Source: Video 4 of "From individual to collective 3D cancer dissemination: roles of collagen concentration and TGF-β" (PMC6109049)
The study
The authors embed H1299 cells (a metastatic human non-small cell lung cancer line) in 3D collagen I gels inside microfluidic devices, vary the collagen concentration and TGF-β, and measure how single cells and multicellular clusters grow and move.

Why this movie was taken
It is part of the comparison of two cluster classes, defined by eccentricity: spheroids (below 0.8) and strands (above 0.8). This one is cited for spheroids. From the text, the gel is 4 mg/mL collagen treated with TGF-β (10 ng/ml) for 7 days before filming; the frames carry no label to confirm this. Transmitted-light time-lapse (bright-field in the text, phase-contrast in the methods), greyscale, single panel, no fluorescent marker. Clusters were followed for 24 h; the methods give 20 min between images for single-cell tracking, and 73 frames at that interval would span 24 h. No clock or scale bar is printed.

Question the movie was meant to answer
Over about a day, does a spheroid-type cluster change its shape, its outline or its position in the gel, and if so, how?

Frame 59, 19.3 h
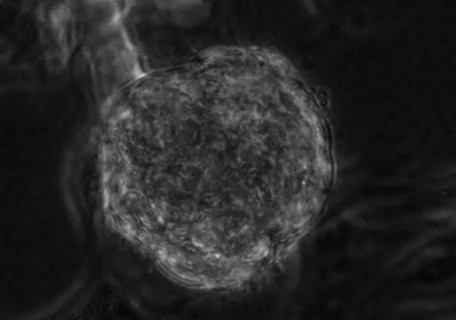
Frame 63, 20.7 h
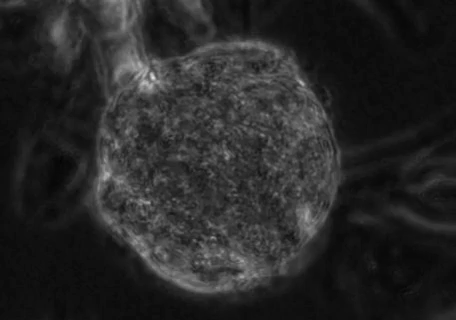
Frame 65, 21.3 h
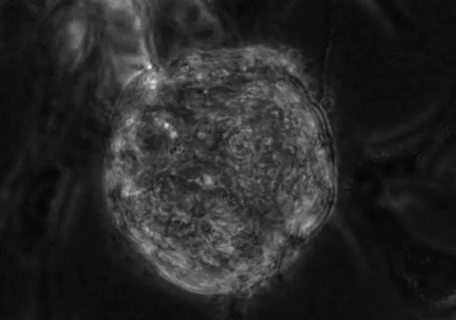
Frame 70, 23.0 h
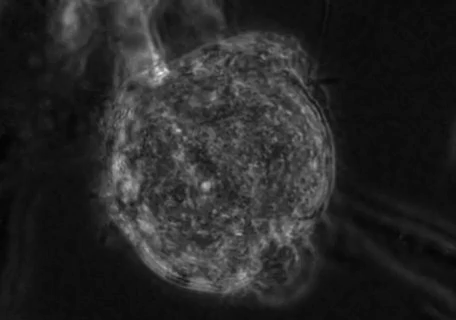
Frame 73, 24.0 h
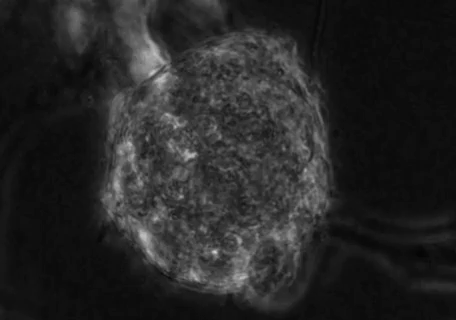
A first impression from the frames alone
A rounded lobe appears within about an hour at the most persistent dent, then becomes a bordered compartment. Seen: a swelling with a thin smooth outer rim and dark looped contents is present at 22.3 h, prominent at 23.0 h, and by 24.0 h is a narrower, bright-bordered compartment partly covered by layers. It lies where the outline was indented for most of the day. Inference: growth is too slow to explain it. It could be a cell group extruded at a weakly adhering site, a large bleb or fluid pocket, or a neighbour being incorporated. The looped contents resemble the isolated neighbouring cells, so arrival from outside deserves equal weight with extrusion. If cells join, spheroids may enlarge by recruitment as well as division.

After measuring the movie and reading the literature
Cell-sized bulge appears on a tumour cluster
In the last two hours of the film, one lung-cancer cell cluster develops one round bulge with contents about the size of a cell; it seems to come from the cluster itself, but the film cannot rule out an outside cell arriving or overlapping.

What could not be tested comes first. Whether the lobe is joined to the cluster, and where its contents came from, needs a z-stack or labelled cells, and this is one unlabelled focal plane. The contents were not tracked backward. Everything below rests on 1 lobe in 1 cluster in 1 movie.

The lobe itself is real. It is visible in 6 of 6 frames from 68 to 73. The flank's height over a chord rises from 26 px at frame 66 to 49 at frame 70, then holds near 50; a circle would give 22-23. The flank is the one with the smallest mean radius earlier in the film.

Two details need correcting. The dent was intermittent and had filled before the lobe appeared: the flank was roughly circular from 20 to 21.7 h. And the lobe's outer limit does not shrink by 24 h; what develops is a bright border around dark contents, clearest in one frame.

I favour resident material, most likely a cell that rounds up or is displaced outward, at about 55%. The contents are roughly one cell wide, using a scale inferred from Fig. 6. They first show inside the previous outline, and the rim then moves out around them. The sector facing the flank was nearly empty beforehand, by a measure that registers neighbours earlier in the film.

Several results go the other way. The neighbouring sector on the right was occupied. A passing cell reached this same flank at frames 26-30, looked lobe-like, and was soon gone, so one of the two lobe-like bodies noted here was an outsider. Neighbours cover tens of pixels between frames. Core sharpness rose gradually between frames 59 and 64, so part of the earlier filling could be refocusing, and the top-left patch shifted 4.8 px as the lobe appeared. The end plateau is lost at the highest threshold. Arrival and overlap therefore each keep about 20%. A bleb fits poorly with structured contents.

The parts of the source paper I read, and Figs 2, 4, 5 and 6, do not mention or plot the lobe; the text calls spheroid shapes stable and describes irregular growth. Its mixed-colour experiment gave few mixed clusters, which counts against recruitment as a main route of growth in general, not for this lobe. Recruitment of single cells is known elsewhere, as are divisions near a spheroid's surface. Video 6 shows other cell-sized lobes, uncounted.

This is one ordinary-looking instance of surface cell activity, cut off by the end of the film.

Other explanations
1. Outside cell arriving in contact or being incorporated, about 20%. For: rounded neighbours look similar (frames 15, 17, 21); a neighbour reached this flank in frames 26-30; right-hand sector occupied. Against: nothing seen approaching in the facing sector; contents start inside the outline; that earlier visitor did not stay; mixed clusters are rare in the paper.
2. Overlap without contact, or out-of-plane material coming into focus, about 20%. For: overlap demonstrably happened here at frames 28-31; a pale band lay along the flank in frames 62-63 and 66-67; gradual sharpness rise in frames 59-64; methods warn of cells on glass and PDMS. Against: rim not blurrier than the outline (noisy); no focus step at 68; bright cluster layers border the contents in frame 72.
3. Large bleb or fluid pocket, about 5%. Against: structured contents from the first frame; persistence at least 1.7 h.
4. Mitotic rounding is a sub-case of the leading explanation; no division is seen and none is excluded.
5. Splice or compression artefact, under 1%: six consecutive frames, no jump in frame differences.

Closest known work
Nearest: PMC6109049 (source, opened): same cells, gel and movie; reports irregular growth, peripheral escape and monoclonal clusters. Left as new: only the description of one unlabelled lobe.
PMC5338862 (opened, passages): single melanoma cells join aggregates in Matrigel, by 3D reconstruction. Same: recruitment idea, already known. Differs: cell type and gel; says breast-derived lines did not show single-cell joining.
PMC8358442 (opened, passages): labelled single ovarian cells enter immature but not mature coated spheroids within 24 h. Differs: suspension culture.
PMC3274476 (opened, passages): live division in spheroids, dividing cells in outer layers. Makes division-related rounding ordinary; no collagen lobes described.
PMC4791242 (opened, passages): fibrosarcoma spheroids in collagen with fast peripheral cell movement. Same: active surface cells; differs: invasion focus.
PMC7968691 (opened, passages): model of spheroid formation in collagen; no lobe event in the passages.
Other search hits were seen as openings only; none of those openings describes this event.

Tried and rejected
Whole-cluster segmentation leaked into the top attachment and passing neighbours; its eccentricities were discarded. The fixed-threshold radial edge remains contaminated by the attachment at -40 to -60 deg and by neighbours in many early frames, so the ranking of largest 1 h edge changes was not used; the lobe's 15 px rise in 1 h is under twice the SD (8.8 px) of that contaminated distribution. The automatic dark-core search picked outside background in several frames. The circle fit failed in frame 73 (rms 7 px) and gave radius 59 px in frame 71. Neighbour speeds and pixel size were read by eye. Back-tracking of the contents was not attempted.

